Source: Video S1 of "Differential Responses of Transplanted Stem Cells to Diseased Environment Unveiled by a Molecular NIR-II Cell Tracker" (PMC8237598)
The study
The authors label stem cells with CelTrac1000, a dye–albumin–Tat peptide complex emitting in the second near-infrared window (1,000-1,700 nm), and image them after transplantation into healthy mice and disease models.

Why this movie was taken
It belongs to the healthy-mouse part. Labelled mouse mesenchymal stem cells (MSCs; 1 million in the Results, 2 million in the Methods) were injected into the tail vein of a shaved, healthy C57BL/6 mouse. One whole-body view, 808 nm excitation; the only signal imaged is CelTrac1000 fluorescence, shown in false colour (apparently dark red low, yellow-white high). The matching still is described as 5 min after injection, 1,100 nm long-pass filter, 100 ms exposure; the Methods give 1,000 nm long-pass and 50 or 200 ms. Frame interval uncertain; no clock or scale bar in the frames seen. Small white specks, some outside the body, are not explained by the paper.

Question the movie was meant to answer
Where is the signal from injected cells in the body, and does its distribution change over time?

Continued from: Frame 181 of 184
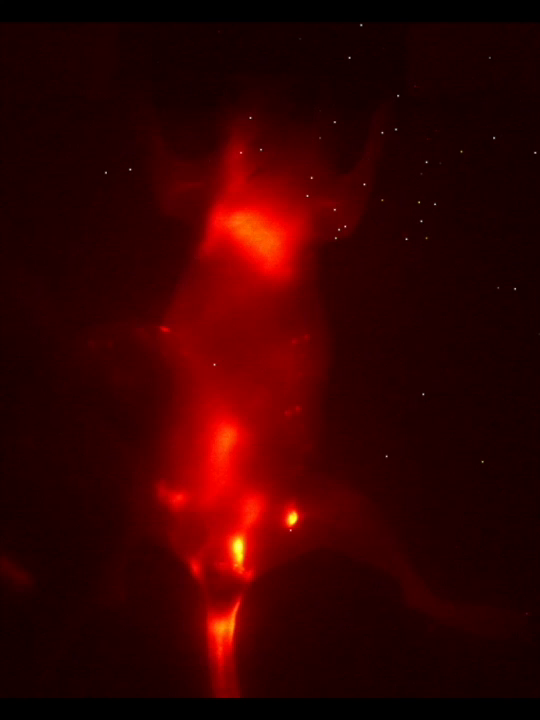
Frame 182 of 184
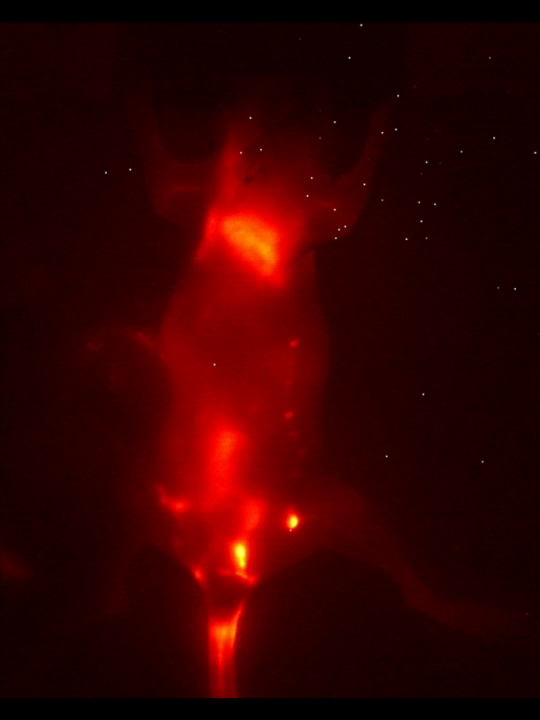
The mouse's trunk is caught sharply after the rebound, and its label reappears in focus without having redistributed. Each doubled flank bead is now a single spot near the midline-side member of its former pair, as expected if the pair recorded the trunk's positions before and after it slid. Fainter beads reappear between them, so they had probably been smeared out and not drained.

The beads and groin focus shift slightly tailward together, keeping nearly the same spacing. That is posture change, and shows no headward lymph transport over this step. The chest label, neck and forelimb margins sharpen too, so the brighter lung patch probably reflects less blur and not newly arrived MSCs. The abdominal glow fades a little more even as the chest peak recovers, which again suggests that it depends on tissue depth or pressure. The liver region gains no focus.

The bright sliver at the waist gives way to a faint streak beside the flank, making light caught at the finger or skin contact likelier than labelled tissue.

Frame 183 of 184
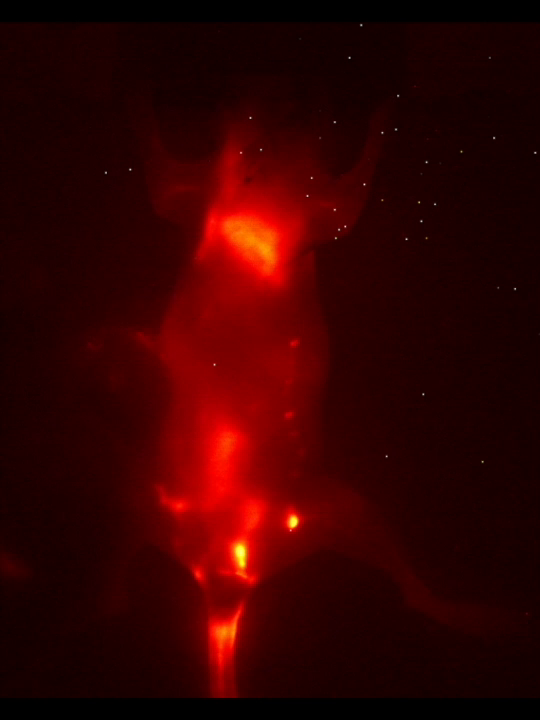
The mouse and its label add nothing new over this step, because the movie appears to repeat the exposure it has just shown. The chest, probably the lungs, remains the largest bright region, a weaker abdominal glow and the pelvic and groin foci are present, and the liver region shows no focus. The flank beads are single and keep their spacing from the groin focus, with none seen at the axilla.

One sharp exposure shows little motion blur at that moment, not lasting stillness, so the pause cannot show that lymph flow has stopped or that MSCs are stably lodged in the lungs.

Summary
Blood returning from the mouse's tail vein passes through the right heart and enters the lung capillaries. In other studies, 50-80% of injected MSCs lodge in the lungs, largely because of their size (PMC8322774). The chest already holds most of the bright label at frame 1 and remains the largest bright region to frame 183, so delivery to the lungs probably preceded the recording. The tail base also stays bright, suggesting label retained or leaked near injection. Breaths (frames 53 and 104) shift the tissues slightly without redistributing label. From about frame 30 a packet on one flank moves toward the forelimb, with a fainter, faster one ahead of it, while the groin focus stays nearly fixed. The movement continues to frame 117. An experimenter's hand shades the lower body from frame 117 and deforms the trunk from frame 122. An abdominal glow then appears, the channel looks more beaded, and the packet slows and stalls (frames 130 to 174). From frame 122 on, posture and pressure are mixed with any transport. The 184 frames repeat only about 43 exposures, four or five frames each, so short still phases carry no evidence.

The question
Partly answered. Signal lies mainly in the chest, probably the lungs, with further label in the lower neck, tail base, pelvis, groin and one flank. Its overall distribution does not visibly change, and the liver region gains no distinct focus, although in the paper's arrival movie (Video S2, another recording) liver-region signal rises more than twofold. Local transport is clearest from about frame 30 to 117, before the trunk deforms. The abdominal glow cannot be called new accumulation, because it appeared in a single exposure step with changed posture and lighting. The on-screen title says "MSC clusters", but fluorescence alone cannot separate intact cells, dead cells and leaked dye. Initial arrival was not captured. The uncertain frame interval prevents an absolute speed, but the packet covers roughly one-eighth of the groin-to-forelimb distance between the two visible breaths.

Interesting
The flank packets follow a beaded line between groin and forelimb. In mice a contractile lymphatic joins the inguinal and axillary nodes there (PMC4785392), with a superficial epigastric vein about 200 micrometres away (PMC3565997). I am confident of the movement and moderately favour lymph. Separate vascular and lymphatic tracers, imaging without touching the mouse and microscopy of the channel would test this, and whether pressing the flank stalls the flow.

The abdominal glow fades by more than a third from its peak as the finger withdraws (frames 141 to 183), but remains visible. Pressure or posture therefore probably contributes to it, over some label already present. Spleen, a deep vein or lymph node could hold that label; my confidence in any organ is low. Imaging several fixed postures, then dissecting and sectioning the organs, would locate it.

Label extends from the chest into the lower neck from frame 1. Cells or dye may have passed the lungs, or chest light may scatter through overlying tissue; I am unsure. Imaging from the moment of injection, free-dye and dead-cell controls, and a genetic MSC marker in neck tissue would separate these.

